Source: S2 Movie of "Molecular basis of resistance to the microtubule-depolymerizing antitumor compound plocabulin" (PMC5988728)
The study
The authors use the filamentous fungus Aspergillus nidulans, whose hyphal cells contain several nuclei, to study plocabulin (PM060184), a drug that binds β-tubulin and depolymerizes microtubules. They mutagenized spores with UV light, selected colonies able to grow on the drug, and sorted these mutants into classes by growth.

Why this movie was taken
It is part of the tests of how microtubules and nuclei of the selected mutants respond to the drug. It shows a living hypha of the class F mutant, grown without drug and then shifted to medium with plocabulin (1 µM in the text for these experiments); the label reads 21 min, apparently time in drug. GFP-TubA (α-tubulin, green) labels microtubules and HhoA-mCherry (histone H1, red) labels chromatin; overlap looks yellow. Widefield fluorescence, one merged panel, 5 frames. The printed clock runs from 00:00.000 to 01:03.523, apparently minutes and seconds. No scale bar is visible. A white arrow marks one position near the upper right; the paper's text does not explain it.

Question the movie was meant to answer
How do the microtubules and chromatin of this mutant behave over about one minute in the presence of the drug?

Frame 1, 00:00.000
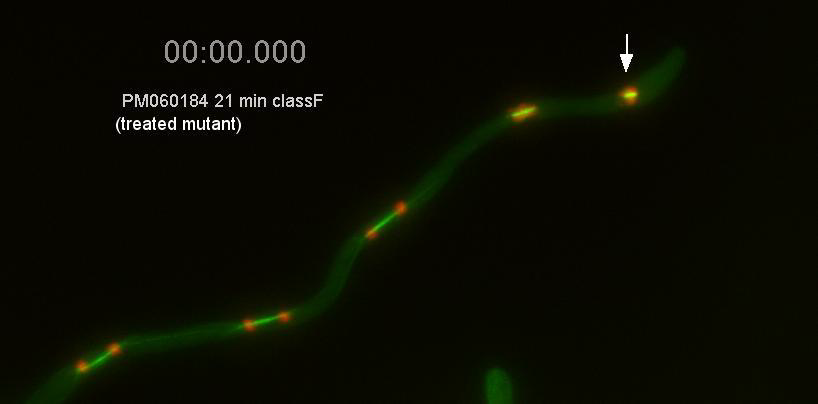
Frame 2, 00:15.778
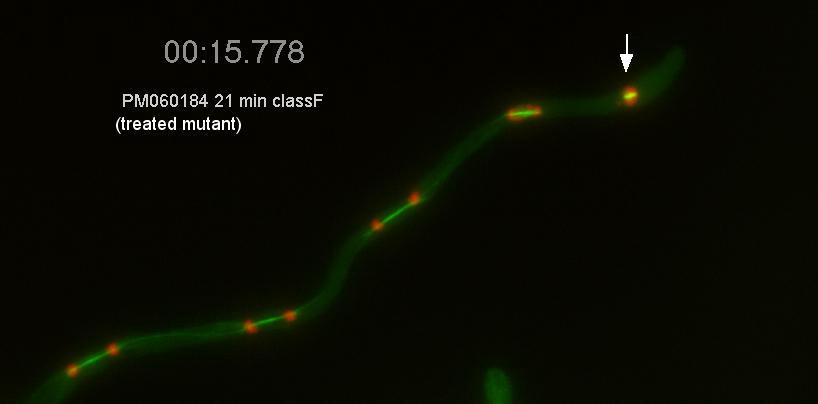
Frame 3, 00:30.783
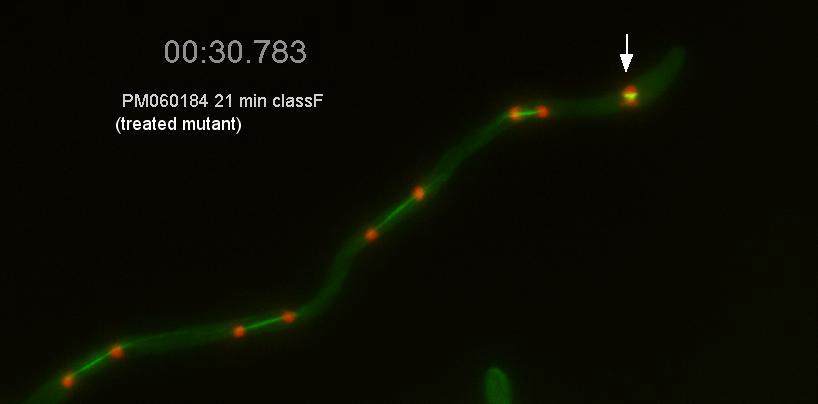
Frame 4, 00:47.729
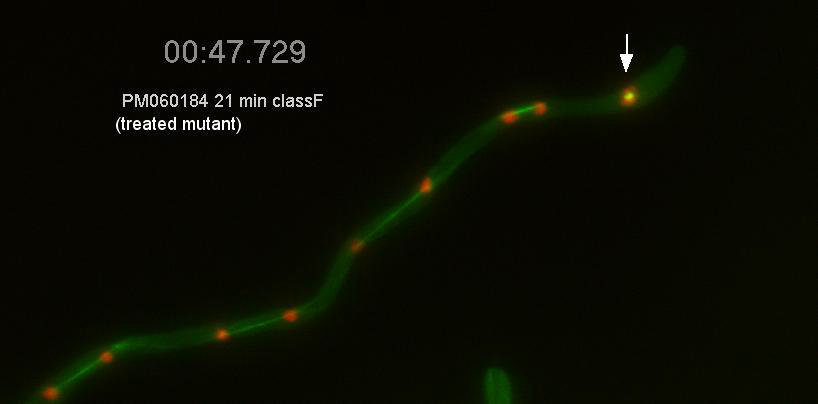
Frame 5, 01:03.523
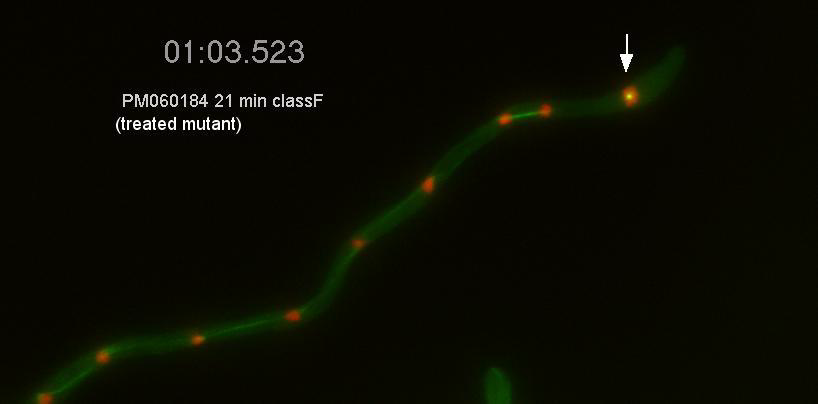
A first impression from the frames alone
Anaphase B converts unequal spacing into nearly even spacing of daughter nuclei, and the third spindle stops when its length matches the gaps beside it. Seen: at 0 s the gaps between neighbouring mitotic figures are about 3-4 times the length of a spindle. At 64 s the third and fourth spindles and the three gaps flanking them (rearmost-fourth, fourth-third, third-second) are about equal, within roughly 10% by my reading of the HhoA-mCherry positions. The third spindle stops at 48 s, when its length is close to the gap on its tip side, and its bar is lost by 64 s. The rearmost pair, slowing when last seen, is about a quarter shorter. Known: multinucleate hyphae keep fairly regular nuclear spacing, usually credited to interphase microtubules and motors. Inference: the spindles themselves, perhaps through astral contact between neighbouring daughters, may set much of the spacing before interphase arrays return. A fixed maximum spindle length combined with regular starting spacing could give the same result by chance.

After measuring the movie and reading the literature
Dividing fungal nuclei look evenly spaced once
In the last frame of a one-minute movie of one fungal filament, two division spindles and the three gaps beside them are almost equally long, but the movie ends there, so nobody can say whether the even spacing lasts or is more than coincidence.

The decisive tests cannot be run: there are no later frames, one hypha, and no wild-type spindle in S1 that completes anaphase (its spindles reach 49 and 46 px). What follows describes one hypha.

Hyphal cells of Aspergillus nidulans hold many nuclei that divide nearly together. Here four spindles elongate while the nucleus nearest the tip stays blocked. The named equality is in the pixels. Two spindles and three flanking gaps go from 36-155 px (CV 0.58) to 91-100 px (CV 0.037; 0.018-0.078 with 2 px tracking error) in 64 s, without drift. It covers 5 of 8 intervals in 1 of 5 frames; over all eight the CV is 0.24. Spindle 5 remains at 71 px, and cropping does not explain this.

The stopping rule is not supported. Only 1 of 4 spindles is seen to stop, and when it had reached its final length the tip-side gap was 18% longer and the rear gap 6% longer. The match came later, as neighbours moved. Its midzone tubulin meanwhile fell from 88 to 10 grey levels above background, consistent with disassembly. Spindle 5 slowed while facing a longer gap.

Does the evenness last? Spindle 4 was at its fastest in the final interval, and at that speed the CV would be back to 0.19 in 16 s. Against this, spindle 3 stopped abruptly from the same speed at a similar midzone signal (26, versus 21 for spindle 4 at the end). So I cannot say whether the frame is a passing moment or an end state. Regular starting positions plus ordinary elongation, with coincidence, remains the best account (about 65%).

One feature exceeds that account: growth was one-sided, and symmetric growth to the same lengths would leave CV 0.16. Spindles 4 and 3 moved mainly into their larger gap, spindle 2 did not: 2 of 3 overall, 8 of 12 by interval, not distinguishable from chance. The S-bend between 4 and 3 could block a stiff spindle equally well. Neighbour sensing is untested, and no microtubules bridging the gaps can be resolved.

The paper describes the near-synchronous anaphase and blocked leading nucleus, not spacing, in the passages, legends and Figs 3-4 examined. The nearest opened work is aster repulsion in fly explants, with centrosome spacing in worm embryos and telophase separation in hyphae. What is left as new is one description, worth longer imaging in straight hyphae but not a claim of mechanism.

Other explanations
(1) Neighbour sensing by microtubules, pushing or pulling (about 15%). For: over the whole clip 2 of 3 measurable spindles (4 and 3) extended more into the larger flanking gap; by single intervals 8 of 12, and 3 of 3 in the last interval. Against: spindle 2 went the other way overall (1 of 3); 4 of 12 intervals disagree; intervals are not independent and several differences are within tracking error, so 8 of 12 is not distinguishable from chance; no microtubules joining neighbours across gaps can be resolved in the compressed merge. Perturbation not possible here.

(2) Hyphal bends (about 15%, or a contributor). For: gap 4-3 is the S-bend, and the tip-side pole of spindle 4 halts at arc 258-268 px, before the sharpest curvature (8 degrees per 10 px at 290). Against: the rear poles of spindles 3 and 2 enter or cross bends of 4-5 degrees per 10 px. Straight hyphae were not available.

(3) One fixed final length (about 5%). For: spindles 3 (91 px) and 4 (98 px) are close. Against: spindle 5 slows at 71 px, confirmed by template match.

(4) Drift or tracking error: rejected.

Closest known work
Nearest opened: PMC10911390 (passages). Drosophila explants: aster-aster repulsion is proposed to keep nuclei evenly separated in a syncytium. Same: spacing of microtubule centres in one cytoplasm. Different: animal asters, no hypha, forces tested. Left as new: only the description of one hypha in which spindle and gap lengths converge in one frame.
PMC10627822 (passages): C. elegans, dynein-dependent spacing of sister and non-sister centrosomes, said to extend to spindle elongation. Different: enucleated embryo.
PMC8950801 (passages): review; microtubule-dependent nuclear separation at telophase in Schizophyllum hyphae, dynein as main factor in ascomycete nuclear distribution. Different: no equalised spacing.
PMC4492595 (passages) and PMC3691152 (passages): live A. nidulans mitosis; no inter-nuclear spacing returned.
PMC4086812 (searched inside): A. nidulans augmin; nothing relevant returned.
PMC9259616 (abstract only): cricket syncytium, nuclear speed varies with local density.
Ashbya nuclear repulsion is a lead from memory; the search did not return it.

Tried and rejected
Drift as a cause: rejected. Symmetric elongation alone: does not reproduce the evenness. Common final length: contradicted by spindle 5; the edge-crop excuse was tested and failed. Toward-the-larger-gap rule: 2 of 3 overall, 8 of 12 by interval, inconclusive. My first reading that the evenness must be transient was weakened, because spindle 3 stopped abruptly from a similar speed and similar midzone signal. S1 control: unusable, mitosis not completed. Micrometre conversion not attempted: no scale bar. Ten searches (a check and 16 were not searches) returned no hyphal report of spindle-equalised spacing, which is a limited open-access search.

